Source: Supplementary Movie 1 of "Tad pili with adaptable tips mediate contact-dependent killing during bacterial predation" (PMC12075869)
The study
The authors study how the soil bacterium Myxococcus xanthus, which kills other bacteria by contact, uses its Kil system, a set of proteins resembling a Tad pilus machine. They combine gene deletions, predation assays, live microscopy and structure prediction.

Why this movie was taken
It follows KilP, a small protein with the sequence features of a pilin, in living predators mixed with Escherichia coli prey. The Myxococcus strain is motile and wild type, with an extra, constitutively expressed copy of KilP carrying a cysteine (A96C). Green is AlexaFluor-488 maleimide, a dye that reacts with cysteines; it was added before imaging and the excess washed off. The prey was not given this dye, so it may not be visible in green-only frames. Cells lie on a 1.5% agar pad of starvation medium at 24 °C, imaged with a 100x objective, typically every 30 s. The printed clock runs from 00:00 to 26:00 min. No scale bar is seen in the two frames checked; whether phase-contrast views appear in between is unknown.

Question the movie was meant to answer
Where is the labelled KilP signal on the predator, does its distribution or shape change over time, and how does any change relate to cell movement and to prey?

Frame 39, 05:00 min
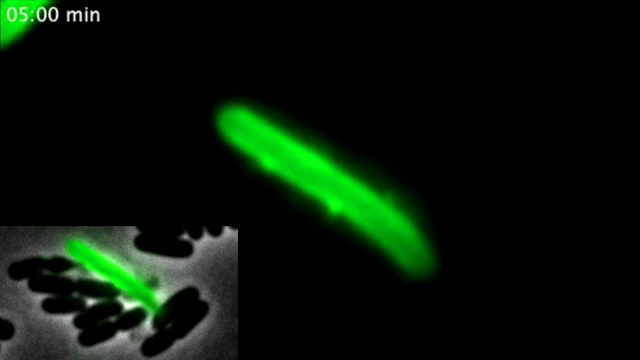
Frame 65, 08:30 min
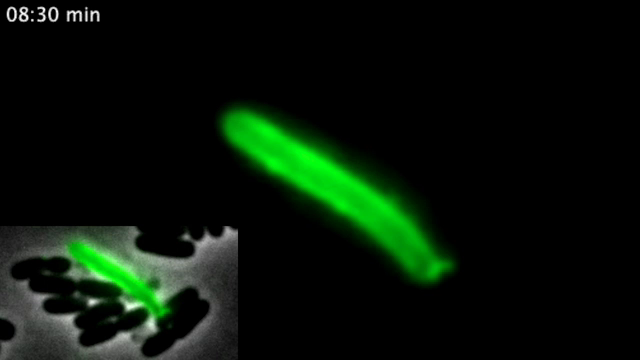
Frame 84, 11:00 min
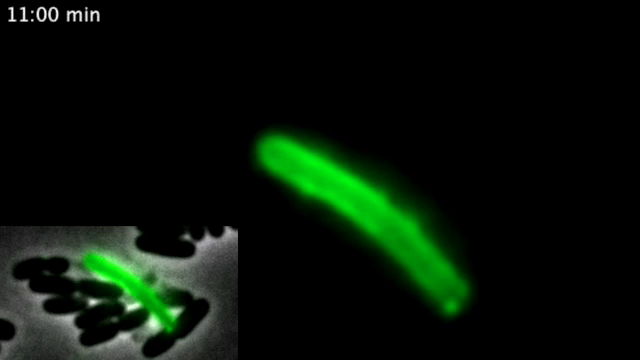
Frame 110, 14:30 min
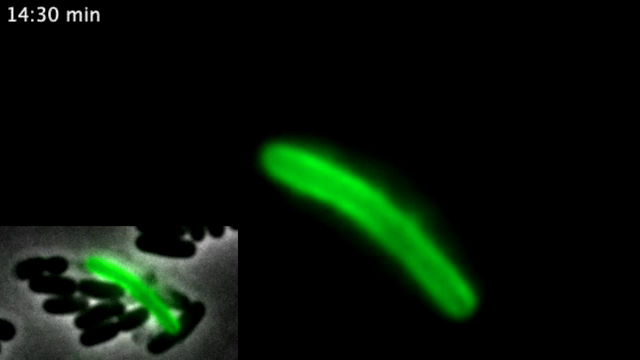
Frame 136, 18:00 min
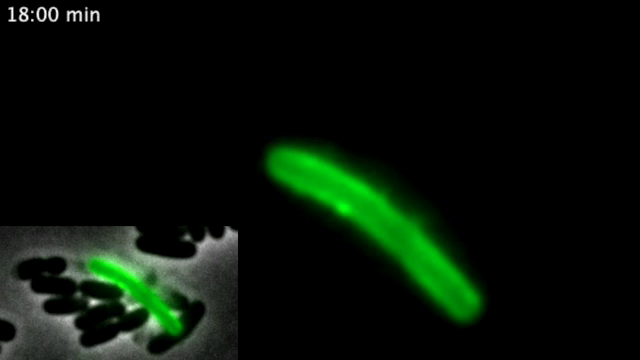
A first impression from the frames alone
KilP gathers twice at the same prey end, using a different stretch of predator envelope each time. Seen: a flank KilP focus is present from about 02:30 and lost by about 09:30 as the cell glides. A new compact focus forms by 15:30 at the same prey end, after the predator has advanced nearly a quarter of its length. Inference: prey contact, not a fixed Kil station on the predator, sets where the machine assembles, and a prey that survived one assembly can be engaged again. The gap of about six minutes with contact apparently still present suggests contact alone is not enough; a refractory period, loss of tight apposition or a motility state may gate reassembly. It is one cell and one prey.

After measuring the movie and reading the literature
Predator re-engages a prey at one spot
In one predator and one prey, Myxococcus gathered its killing-pilus protein against an E. coli end, largely lost it while sliding forward by about a fifth of its length, and after stopping gathered it at the same prey end on a different part of its own surface, without the prey clearly bursting.

What cannot be tested comes first. This is one predator, one prey and the paper's only movie. There is no Kil base marker, death dye or dye control, so machine assembly, prey survival and any refractory period remain inference.

The observation itself holds. With the predator straightened and the prey inset placed in the same coordinates, a KilP focus lies about 55% of the way from the rear pole at 3.5-9.0 min, and about 35% at 15.0-25.5 min. In prey coordinates both lie within a few pixels, at the end of one nearly immobile rod. Three prey lie beside that flank: a focus formed at two, and repeated at one; the other prey had already lost contrast.

Several measurements narrow the first reader's account. The gap retains a faint prey-fixed trace, above same-flank background but not above opposite-flank texture. A dim remnant moved with the predator at 9.5 min, and the other flank focus travelled with the predator after its prey lost contrast. Thus contact may set where a focus arises without pinning it there.

The timing resembles known behaviour. Each episode faded as the predator moved again, though the overall relation between movement and brightness is weak. The eLife 2021 study already reports that Kil clusters form at no fixed cellular site but where predator touches prey, and disperse when motility resumes. The predator was almost still for about 3 min before the second focus, but this lies in the tail of the paper's pause-to-pilus times, so no refractory period is required. The third neighbour stayed dark beside the flank without a stable focus, which argues against a purely optical effect and fits the published finding that many contacts are unproductive; the ring shows adjacency, not touching.

The prey's fate is the remaining interest. Its body stays dark to 24 min, whereas two neighbours lose contrast. Yet its end beside the focus brightened in phase from 20.5 to 23.0 min and then recovered. That could be a reversible shrinkage or a small shift of the rod; I cannot tell which. The source paper reports that pili are almost always associated with lysis, with a minority of contacts not lysing, and shows single episodes at each prey in the figures I viewed.

What is left as new is one repeated gathering at one prey spot, from two stretches of envelope, without full lysis. It is a modest new case of a known behaviour, and many more prey would be needed to claim more.

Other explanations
1) KilP left on the prey end, with the predator sliding over it (about 15%). For: weak prey-fixed trace in the gap. Against: readings of 0-1 at 11.5 and 14.0 min, remnant leaving with the predator at 9.5, second focus brighter. Prey-side or predator-side signal cannot be resolved.

2) Optical or topographic brightening at a pressed prey end (about 15-20%). For: no filament, no control; opposite-flank texture reaches gap values. Against: a third prey stays equally dark beside the flank throughout with no stable focus, and at the repeat prey phase is unchanged while brightness rises between 14.5 and 15.5 min. The ring sampled (24-37 px from midline) shows adjacency, not touching.

3) One predator-fixed cluster carried along (under 5%): arc changes 147 to 92, though the other flank focus behaves so.

4) Drift or a different prey (under 5%): excluded by registration.

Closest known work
Nearest: PMC8460266 (opened), eLife 2021. Same: Kil clusters "did not localize to any specific cellular site but they formed where Myxococcus touched the prey cells"; correlated with motility arrest, dispersal with motility resumption; about 30% of contacts make clusters, more than 80% of WT clusters lead to lysis; phase contraction at the prey pole before death. Left as new: two gatherings at one prey site from two envelope stretches (1 case), and a KilP focus lasting about 10 min without full lysis.

PMC12075869 (opened, the source): KilP foci and pili at contact, single episodes.

PMC10433427, PMC10849154: seen only as search results, not opened. Type VI search: none opened.

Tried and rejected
Drift, wrong prey and repeated frames: rejected. First segmentation cut the predator at x=230 and was redone. One registration attempt failed with an indexing error and was redone. My earlier statement that the prey showed no contrast change is withdrawn: averaged boxes missed a transient change at its end (a check versus). The claim that the gap trace beats background is narrowed: it beats same-flank but not opposite-flank texture. Early heights are compressed by some clipping, so the late/early ratio is not used. Phase alignment before 3.5 min is distorted by loss of the top-left prey, so earlier onset and the apparent phase drop at 3.5 min are not interpreted.

